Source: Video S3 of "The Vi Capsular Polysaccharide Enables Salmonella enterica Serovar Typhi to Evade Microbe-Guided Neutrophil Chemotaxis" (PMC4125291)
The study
The authors use single-cell experiments to compare how neutrophils respond to different bacteria brought near them: E. coli Nissle 1917, Salmonella Typhimurium and Salmonella Typhi. They also test the roles of serum complement and of the Vi capsular polysaccharide of S. Typhi.

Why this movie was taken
It is the S. Typhi case (wild type, strain Ty2, which carries the Vi capsule) in the basic comparison of the three bacteria. One initially quiescent human neutrophil is held by suction at the tip of a glass micropipette (inner diameter 2-3 µm). Bacteria are held by laser tweezers, which are not themselves visible, and are brought stepwise close to the cell. The medium is a buffered salt solution with human serum (10% autologous in the methods). Single greyscale view; no fluorescent marker is mentioned. The operator can move the bacteria and the pipette, so their movement need not be the cell's own. No clock or scale bar is visible in the supplied frames; frame interval and scale are not stated.

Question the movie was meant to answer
Does the neutrophil change shape when S. Typhi is brought near it in serum, and if so, when and in which direction?

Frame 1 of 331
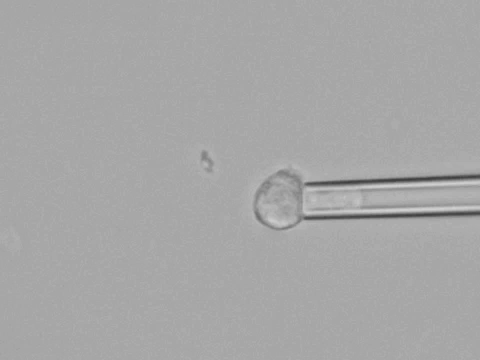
A single human neutrophil is held by gentle suction, facing a small cluster of S. Typhi in serum. Neutrophils detect microbes at a distance through G-protein-coupled receptors for formyl peptides shed by bacteria and for C5a, which complement releases when it is activated on a microbial surface. In published tests of this design the response needed serum, so C5a, not formyl peptide, is the likelier guide (PMC5445147). In other work, these receptors drive local actin assembly through Gi, PI3K and Rac, pushing out a pseudopod on the side where attractant is highest. A held cell cannot crawl, so its shape can report both detection and direction. Ty2 carries the Vi capsule, which is known to limit complement deposition (PMC12068720), so the experiment probes whether enough attractant still reaches the cell.

The neutrophil now looks largely unstimulated: its free surface is smooth and rounded, with no pseudopod toward the bacteria, which sit about three-quarters of a cell diameter away without contact. A cylinder of cytoplasm almost as long as the cell is wide fills the pipette mouth, as expected of a soft cell with slack membrane yielding to suction; its shortening could later signal rising cortical tension, if suction stays constant. The outline is uneven beside the pipette, on the bacteria's side of the cell. This may be a suction fold or slight ruffling, and one frame cannot distinguish them.

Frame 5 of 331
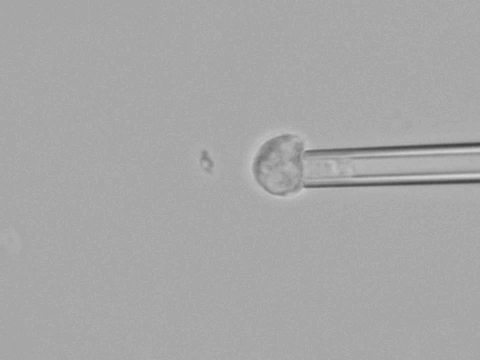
The neutrophil still shows no chemotactic response, although it is now better placed to detect the bacteria. The operator has moved the pipette so that the cell's free pole faces the S. Typhi cluster, which has stayed where it was; the gap is somewhat under one cell diameter. That pole remains smooth and rounded, with no pseudopod. Small attractants such as formyl peptides or C5a should diffuse across a gap of a few micrometres in well under a second, so their travel time is unlikely to be limiting. Either too little is being released, or the cell has not yet had time to turn receptor signalling into actin assembly, which in other work takes seconds or longer.

The uneven edge remains beside the pipette mouth, away from the bacteria, so a suction fold now seems more likely than directed ruffling. The aspirated cylinder looks slightly shorter, but the focus has shifted, so this is not evidence of higher cortical tension.

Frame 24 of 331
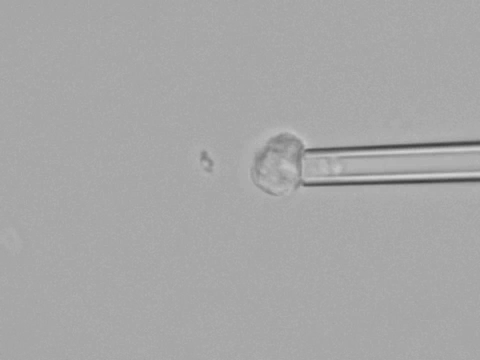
The neutrophil is probably beginning to respond: it is drawing its aspirated cylinder back out of the pipette, while the bacteria stay put and the gap barely changes. The cylinder shortens steadily, by about a fifth overall, and the trend persists through changes of focus, so the slight shortening I discounted earlier was probably the start of a real retraction. If suction is constant, cortical tension is rising, plausibly as receptor signalling builds cortical actin and engages myosin II; lowered suction would look the same.

The free surface has also lost its smooth curve. It is now faceted, with a flattened shoulder and a very slight bulge on the side facing S. Typhi. This could be early actin-driven ruffling, but it appears together with a focus shift and is too small to call a pseudopod. The notch beside the pipette has largely filled in, which fits a suction fold smoothing out as cytoplasm returns to the cell body.

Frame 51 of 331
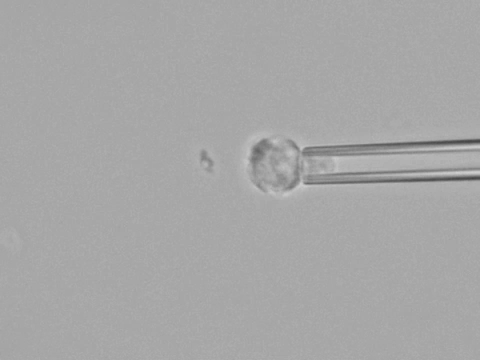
The neutrophil is rounding up rather than polarising. The faceted shoulder beside the pipette subsides, mostly early in the interval, and the body becomes nearly spherical while the S. Typhi cluster stays put without contact. The slight bulge I considered possible ruffling has not grown into a pseudopod, so it was more likely passive distortion or a transient surface irregularity. The bacteria-facing edge sits only marginally closer to them, as expected if the flattened body is rounding out.

The aspirated cylinder keeps shortening, by nearly another fifth and mostly in the second half of the interval, so the retraction is continuing at a similar size even though refocusing blurs the tip. Rounding and retraction together fit a uniformly tensing cortex, probably actomyosin contraction, which also minimises surface area. Recovery from handling or weaker suction could produce the same result, so detection of S. Typhi is not established. Directional actin protrusion, the clearer sign of chemotaxis, is still absent at this distance.

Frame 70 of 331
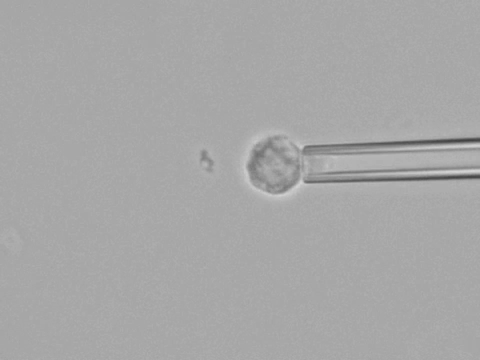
The neutrophil is holding a rounded, unpolarised shape, with no visible chemotactic response to S. Typhi at this separation. The bacteria stay in place, and the pole facing them advances no more than the small variation between frames. A small pointed tuft does stand out on one flank early in the interval: it narrows, then sinks back over about eight frames (54 to 61), longer than a flicker. It is probably a weak actin ruffle or a membrane fold relaxing as the cell rounds. It points sideways rather than at the bacteria and never grows into a pseudopod, so it reports a mildly active surface at most.

The aspirated cylinder has nearly stopped shortening, losing only about a tenth, although its tip is faint. In a held neutrophil, a steady cylinder suggests that cortical tension roughly balances the suction: much weaker tension would let cytoplasm flow further in, and stronger tension would pull it out. The earlier retraction is therefore levelling off, which weakens my suggestion that receptor signalling was steadily tensing the cortex; recovery from handling or a change in suction explains it at least as well. Probably too little attractant reaches the cell, perhaps because Vi limits C5a production, but a slow response is still possible.

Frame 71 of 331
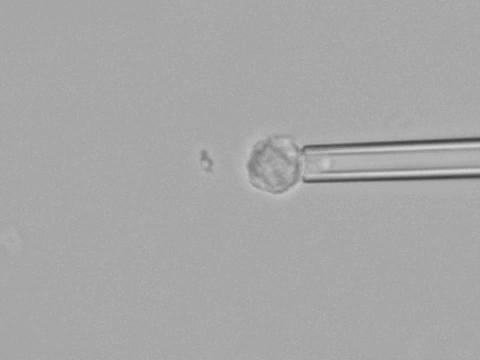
The neutrophil does not visibly change over this single frame step: it stays rounded and unpolarised, the S. Typhi cluster stays put, and the gap between them is the same. A focus shift accounts for most of the difference, so the slightly uneven outline that now shows on one flank, with a shallow dip on the bacteria-facing side, cannot be read as new ruffling. It probably reflects the folds and microvilli in which resting neutrophils are known to store spare membrane (PMC8230032).

The refocus does bring out the rounded tip of the aspirated cylinder, which was faint before. It lies about where the earlier trace of it did, which supports a stable balance between cortical tension and suction rather than continuing retraction. With no protrusion at the facing pole, there is still no sign that chemoattractant signalling has reached the level needed to organise actin toward the bacteria.

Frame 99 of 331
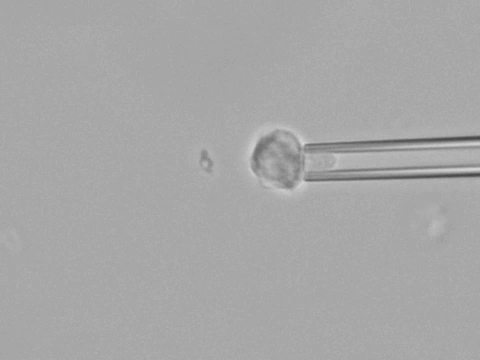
The neutrophil's surface is restless, but it has not polarised toward S. Typhi. Midway through the interval one flank becomes ragged, with a thin, pale rim beyond the granular cytoplasm that lasts about ten frames; this flank then smooths, leaving a faint fringe on the opposite flank. Granule-poor margins like these could be small actin-rich ruffles, which would make my earlier reading of the uneven outline as only stored membrane folds less secure. Focus changes and slight rotation in the pipette are also possible. Neither margin builds toward the bacteria, so any actin assembly is weak and undirected.

The facing pole has drawn back slightly and the body is a little broader across the pipette axis, the opposite of a pseudopod reaching forward. The aspirated cylinder is steady or marginally longer, giving no support for rising cortical tension. With the cluster still in place, any attractant signal probably remains too weak, or too recent, to establish a stable front.

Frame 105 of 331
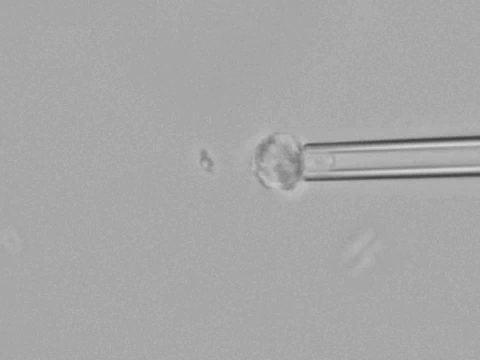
The neutrophil remains unpolarised and makes no lasting move toward S. Typhi, although the bacteria stay in place at the same separation. Its facing pole looks briefly pointed as the focus changes, but the rounded outline is back one frame later, and only a slight unevenness remains there at the end under a similar, milder refocus. A chemotactic pseudopod should persist and grow as actin keeps polymerising against the membrane, so this is more likely a surface fold or small ruffle crossing the focal plane than a new front.

The same refocusing makes the outline look smooth or crinkled from frame to frame, which weakens the case for active ruffling in my last note. The aspirated cylinder keeps essentially the same length, so the balance between cortical tension and suction is unchanged. Any attractant reaching the cell still seems insufficient to organise a stable actin front.

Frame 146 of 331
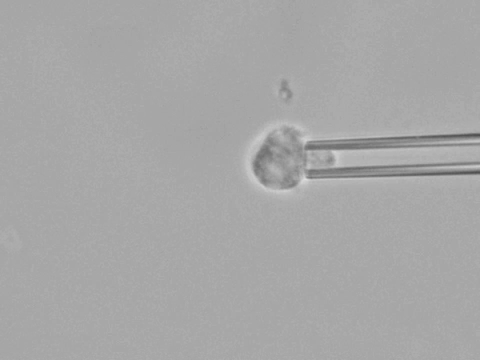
The neutrophil is now visibly more active, and it may be starting to polarise toward S. Typhi in its new position. Early in the interval the operator moves the cluster from the free pole to the flank, stopping about half a cell diameter away, and near the end nudges it slightly closer. This should steepen the attractant gradient and changes where a directed front should form. The surface becomes ragged on several sides. A flap on the flank away from the bacteria sharpens to a point and is then resorbed, while a thin, granule-poor rim appears on the facing flank and later gives way to a broader, granule-filled bulge.

Because these features last through many frames, probably as actin ruffles, my recent doubt about active ruffling now looks too strong. Losing the far flap while the near side fills out would fit signalling being biased toward the bacteria, but the bulge advances very little, most of the final narrowing of the gap is the operator's nudge, focus varies and rotation is possible. The steady aspirated cylinder argues against a large rise in cortical tension.

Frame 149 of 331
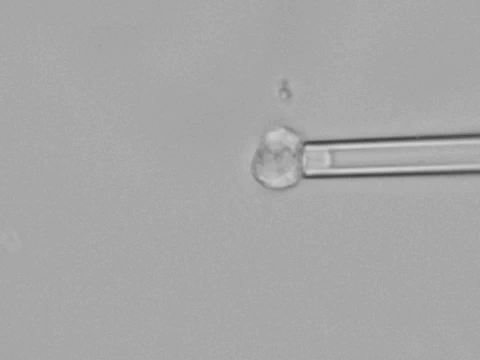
The neutrophil probably already has a broad protrusion on the flank facing S. Typhi, and a focus change now shows its form better. A rounded lobe, paler than the central cytoplasm, is set off from the cell body by a shallow notch on the free-pole side. Its outer edge has not advanced and the bacteria have not moved, so this is not measurable growth over three frames.

A smooth, pale lobe on the bacteria-facing side fits a pseudopod, in which a dense actin network is known to exclude granules. That strengthens the case for directed polarisation, and calling this bulge granule-filled in my last note may have been wrong. The evidence is not decisive, because the opposite margin also brightens with the refocus and a lobe of the nucleus could look similar. The aspirated cylinder is essentially unchanged, so there is still no clear sign of whole-cell contraction. Persistence and growth toward the bacteria would settle it.

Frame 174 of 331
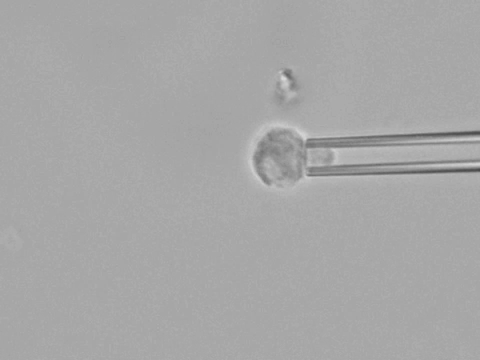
The neutrophil has not sustained polarisation toward S. Typhi: the pale lobe on its facing flank is not distinguishable once the focus changes, and the cell ends nearly round, with that edge no closer to the bacteria. A growing actin-rich pseudopod should have persisted and advanced, so my case for directed polarisation was too strong; the lobe was more likely a nuclear lobe, a fold or a short-lived ruffle.

Midway through the interval the bacterial target abruptly becomes larger, just after a blurred object appears on its far side from the cell. The laser trap has probably gathered more bacteria, although refocusing exaggerates the difference. More bacteria offer more surface on which complement could be activated and C5a released, yet no protrusion follows toward them by the end. Instead a small pointed spur persists for about ten frames at the corner between the free pole and the opposite flank, where the outline is also slightly frayed. It is probably a weak ruffle, too slight to call a front. The aspirated cylinder is essentially unchanged, so there is no sign of rising cortical tension. Attractant probably remains below the level needed for a stable front, or the response to the larger target is delayed.

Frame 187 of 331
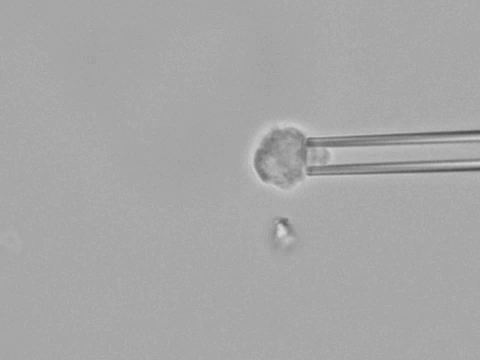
The neutrophil has been given a test of direction: the operator carries the S. Typhi cluster around its free pole to the opposite flank, leaving a gap of about half a cell diameter. A directed front should now be lost on the old side and form on the new one. The cell has no pseudopod on either side, but its surface is becoming less round. A shallow notch appears near the free pole while the bacteria are in transit and persists afterwards, and the newly facing flank ends angular and slightly frayed.

That angularity was already emerging before the bacteria arrived there, so it cannot be credited to their new position. Weak, undirected actin ruffling is plausible, perhaps a delayed response to the larger cluster, although rotation or surface folds could contribute. The aspirated cylinder shortens slightly, by roughly a tenth, despite refocusing. If suction is constant, this hints at a small rise in cortical tension, too little to establish activation.

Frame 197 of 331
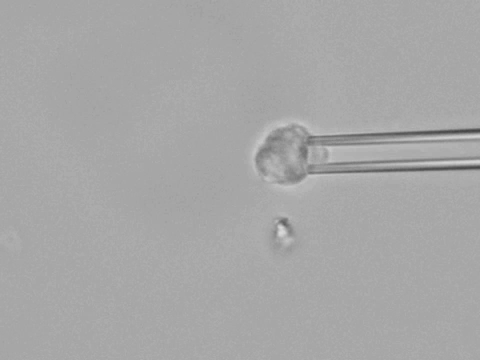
The neutrophil is changing shape, but not by extending a front toward S. Typhi. Its outline becomes lopsided: the side between the free pole and the far flank flattens over several frames, leaving a hump beside the pipette mouth on the far flank and a broad lobe at the free pole. The flattening is still there when the focus returns to nearly its starting level, so refocusing alone does not explain it. Weak actin remodelling is plausible, though rotation of an already uneven cell could look the same.

The flank facing the stationary bacteria loses its angular, frayed look and ends smoothly rounded, slightly farther from them, partly because the pipette has shifted. That angularity was therefore not the start of a pseudopod. The aspirated cylinder is perhaps marginally shorter, too little to show a clear rise in cortical tension. The neutrophil may be becoming more active, but its activity is not yet aligned with the bacteria's new position.

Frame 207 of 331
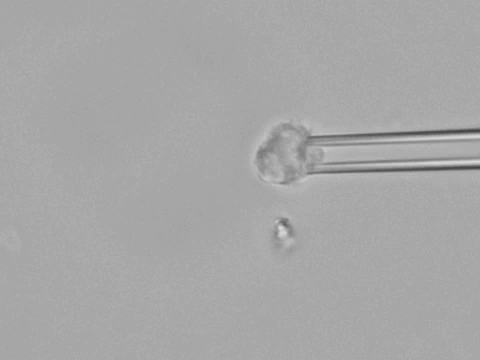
The neutrophil is probably becoming more contractile and active, though it still sends no pseudopod toward S. Typhi. Its aspirated cylinder shortens gradually, by about a fifth, mostly in the second half of the interval. The trend was already clear before the final refocus, so the small shortenings I treated cautiously in the last two notes now look like the start of a real retraction. If suction is constant, cortical tension is rising, plausibly through actin assembly and myosin II contraction; reduced suction would look the same.

The hump on the far flank also changes, becoming ragged midway and carrying fine projections that persist through several frames. This fits local actin ruffling better than rotation alone. It lies away from the bacteria, whose position is unchanged, while the flank facing them stays smooth and does not advance. Attractant may be activating the cell without orienting it, or the ruffling may be spontaneous or left from an earlier cue.

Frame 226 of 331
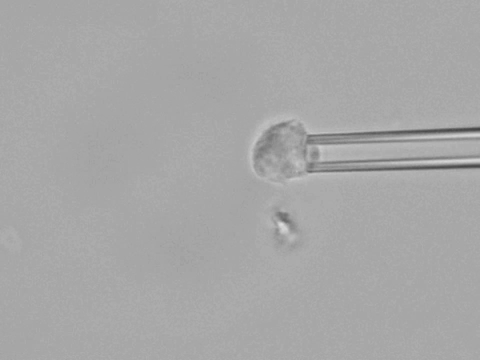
The neutrophil keeps drawing its aspirated cylinder out of the pipette, which strengthens the case for rising cortical tension. The cylinder shortens by about a further quarter, steadily until around frame 220, then nearly levels off. Actin assembly and myosin II contraction would explain this if suction is constant, which the movie cannot show. The body lengthens slightly along the pipette axis and its free pole moves outward, away from the pipette. Returning cytoplasm could account for part of this, so it need not be protrusion.

The cell also fills in the flattening beside the free pole, while the ragged hump on the far flank narrows to a small point and then merges into a smoother dome. That ruffling was therefore short-lived, not the start of a stable front away from the bacteria. Late in the interval the operator moves the S. Typhi cluster slightly closer. The facing flank acquires a faint, slightly angular rim, possibly a ruffle, but it appears with a focus change and has not advanced as a pseudopod.

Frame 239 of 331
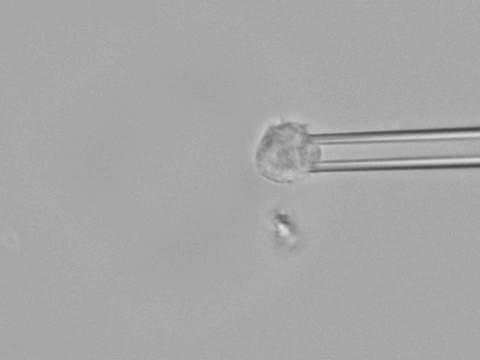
The neutrophil is ruffling again on the flank away from S. Typhi, so its surface activity continues without settling toward the bacteria. A small point forms beside the pipette mouth and persists, and finer projections then appear along the same flank, remaining through several frames at similar focus. Small actin-rich ruffles or spikes are the likeliest cause. I was therefore too quick to call the earlier ruffling there short-lived, because this part of the cortex seems repeatedly active.

The facing flank has a margin of its own. A change of focus early in the interval brings out a broad pale crescent along that flank and around to the free pole, and a thinner, granule-poor rim remains there through the interval. Weak actin assembly on the bacteria's side would fit, but defocus exaggerates it, and its edge does not advance. The side between the far flank and the free pole flattens, making the cell lopsided, and the free pole draws back as the body becomes more compact.

The aspirated cylinder holds its short length, so the retraction has levelled off and cortical tension again roughly balances suction. The cell is probably mildly activated, but attractant is not organising an advancing front toward the bacteria.

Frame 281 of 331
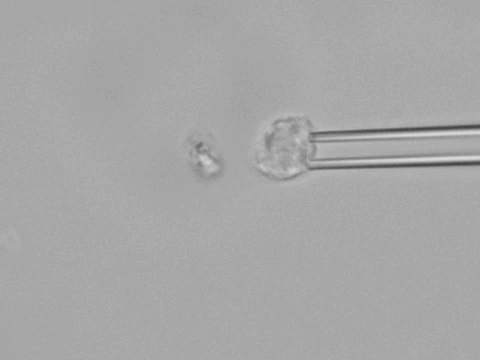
The neutrophil is probably becoming more contractile, and its leading side is newly ambiguous now that the operator has carried S. Typhi around to the free pole, at a gap of a little over half a cell diameter. After holding steady at first, the aspirated cylinder shortens from about frame 254 and ends about a third shorter than at the start of the interval. The levelling off I described last time was therefore a pause. Rising actomyosin tension explains this if suction is constant.

The body becomes strongly lopsided, sloping from a ragged peak on the far flank down to a blunt free pole, then fills out again. The ragged peak crinkles repeatedly, consistent with recurrent actin ruffling that the bacteria's position does not set. A pale, granule-poor band also remains for a while along the flank the bacteria have just left, and by the end a similar margin borders the bacteria-facing pole, whose edge is no farther forward. This could be a nascent actin front, but changes of focus accentuate both margins. Without persistence and growth, it is not yet a pseudopod.

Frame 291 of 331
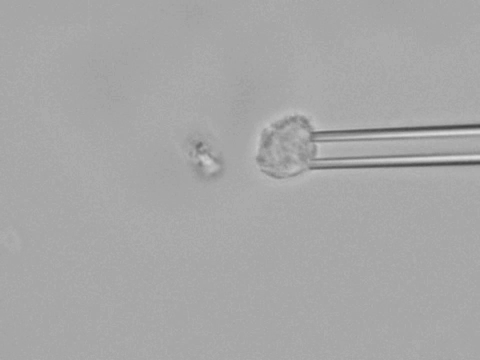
The neutrophil does not build on the possible front at its bacteria-facing pole. The pale, granule-poor margin fades within a few frames and granular texture reaches close to the edge, while the pole stays at about the same distance from the stationary S. Typhi cluster. A growing actin network should have kept excluding granules and pushed forward, so the nascent front I considered last time was probably a transient ruffle or a focus effect.

The side between the far flank and the free pole first fills out its shallow dip, then ends flatter and crinkled, with a small corner near the pole. Continuing weak cortical actin remodelling is plausible, but part of this crinkling appears with refocusing.

Only a short plug of cytoplasm remains in the pipette mouth, and its length is steady. The retraction has paused again, so cortical tension now probably balances suction. The cell seems contracted and mildly active, without a sustained chemotactic front.

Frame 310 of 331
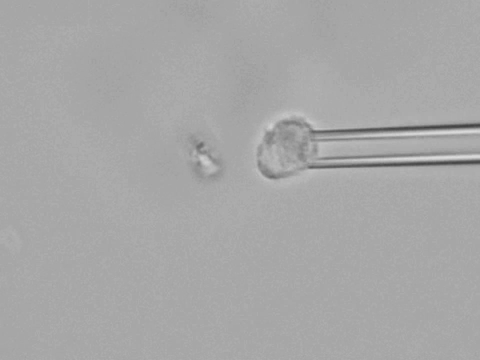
The neutrophil may now be polarising toward S. Typhi, by reshaping rather than reaching. From about the middle of the interval, a broad, smooth lobe becomes distinct at the bacteria-facing pole. A deepening notch marks it off on the far-flank side, while the opposite side straightens back toward the pipette. The lobe is paler than the granular cytoplasm, which now looks denser near the pipette, as expected if an actin network is excluding granules at a new front. It persists through several frames, longer than the pale margin I last dismissed as transient.

Its outer edge has not advanced toward the stationary bacteria, however, and a similar lobe earlier in the movie came to nothing, so a nuclear lobe, rotation or focus could still contribute. The far flank also grows a ragged fringe that later subsides into a smoother dome, so actin activity is not confined to the facing side. The short plug in the pipette is steady, giving no sign of further tension rise.

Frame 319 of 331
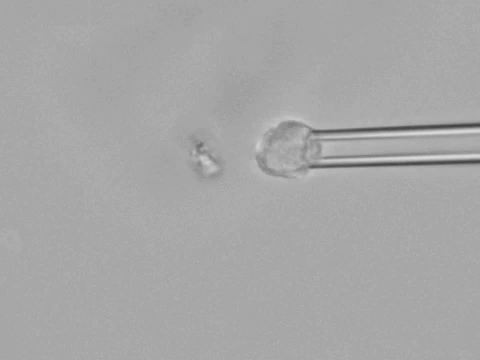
The neutrophil is losing its lopsided shape rather than building a front toward S. Typhi. The side opposite the far flank, which had straightened back toward the pipette, fills out from about mid-interval, and the notch that set off the bacteria-facing lobe becomes shallower. The lobe merges into a rounder body, with its edge essentially no nearer the stationary cluster. My suggestion of polarisation in the last note therefore looks too strong: a sustained actin front should have persisted and advanced. A transient lobe of weak actin remodelling, or rotation of an uneven cell, fits better.

A faint, uneven fringe borders the newly filled side by the end, possibly small ruffles, while the far flank stays a fairly smooth dome. Surface activity thus still appears to shift around the cell rather than follow the bacteria. The plug in the pipette lengthens by about half, gradually and through frames at similar focus, so cytoplasm is flowing back into the pipette for the first time in the movie. If suction is constant, cortical tension is easing as the lobe subsides. The cell probably remains only mildly activated, with too little directional signal to stabilise a front.

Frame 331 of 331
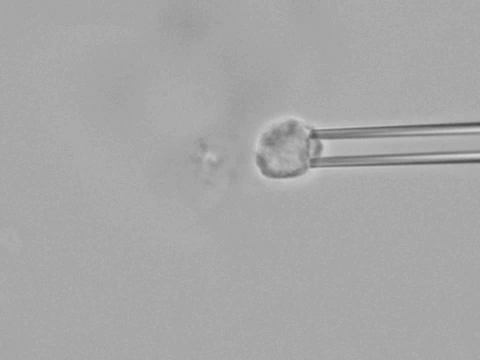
The neutrophil ends the movie compact and unpolarised, with no pseudopod toward S. Typhi. The shallow notch beside the bacteria-facing lobe smooths out, and the fringe I saw on the newly filled side gives way to an even outline by about frame 325, so neither was a lasting front. The facing pole looks slightly pointed around then, but rounds off without advancing. The plug in the pipette stays short and steady, so cortical tension still seems balanced against suction.

Between frames 327 and 329 the bacterial cluster abruptly loosens and fades while the cell stays in similar focus, so the operator probably released the trap and let the bacteria disperse.

Across the movie, the neutrophil shows intermittent ruffling and, if suction was constant, contraction, but no sustained chemotaxis. Vi limiting C5a production would fit, but testing that needs Vi-deficient bacteria and proof that this cell could respond to another attractant.

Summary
A neutrophil senses microbes at a distance through receptors for attractants such as C5a and formyl peptides. In other work, signalling through Gi, PI3K and Rac then builds an actin pseudopod toward the source, and in this kind of assay C5a is the main guide (PMC5445147). Here the held cell could show such a response only by changing shape.

The neutrophil rounded up by frame 71 while its aspirated cylinder fell to about half its starting length, more than my early notes conveyed. It showed no stable front while S. Typhi faced its free pole. After the bacteria moved to one flank (by 111), ruffles rose on several sides and a pale lobe appeared at 146–149 but was gone by 174, although the cluster had grown. Moved to the opposite flank by 187, the bacteria drew no pseudopod; the cylinder shortened again, mainly between 197 and 220. Ruffling recurred on the far flank. Back at the free pole from about 246, the bacteria faced a lobe around 302–316 that faded by 319, as cytoplasm slipped back into the pipette. The cell ended compact.

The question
The neutrophil changed shape, but I saw no sustained protrusion toward S. Typhi. The cell is round in frames 71 and 174 with bacteria at two different sides, ruffled away from them in 239, and without a pseudopod in 331. The bacteria-facing lobes around 146–149 and 310 neither advanced nor lasted, and nuclear shape, rotation or focus could explain them.

The movie answers clearly for this cell that no lasting chemotactic front formed, although the bacteria sat well within the one to two cell diameters at which such responses usually occur (PMC5445147). In the companion movies with serum, neutrophils push obvious pseudopods toward E. coli, S. Typhimurium and S. Typhi lacking the capsule; in heat-inactivated serum they stay smooth and round. The present cell lies between: no pseudopod, but more ruffling than those unstimulated cells. It therefore answers only partly whether S. Typhi was detected; weak activation remains possible. The capsule is a likely reason, but one cell cannot show it, nor that this cell could respond to another attractant. In a later bulk serum test Vi reduced complement deposition, yet its loss did not raise C5a (PMC12068720), so the link is not settled.

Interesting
Retraction without polarisation: the cylinder ends at about a quarter of its starting length. It shortened mostly before 71 and between 187 and 226, reached its minimum around 281–310, then partly recovered by 319. Cylinders did not withdraw like this in the heat-inactivated serum movies, and cells with pseudopods there held almost none, which fits raised cortical tension. I am confident of the shortening, but not its cause. Record suction pressure, include bacteria-free controls, and inhibit myosin II.

Recurrent ruffling away from bacteria: fine projections returned near the pipette on the far flank (about 207, 239, 281, 300). Suction or contact with glass might locally excite actin. My confidence is moderate that these are ruffles, low on cause. Image F-actin while varying suction and pipette coating, with and without bacteria.

More activity later: ruffling first became strong at about 116–140, before the cluster grew, and stayed frequent from 187 onward. This could reflect accumulating weak attractant, or just time in the pipette. My confidence is low. Vary bacterial number and exposure time, image calcium, block C5a or formyl-peptide receptors, and finish with a C5a or fMLP pulse.

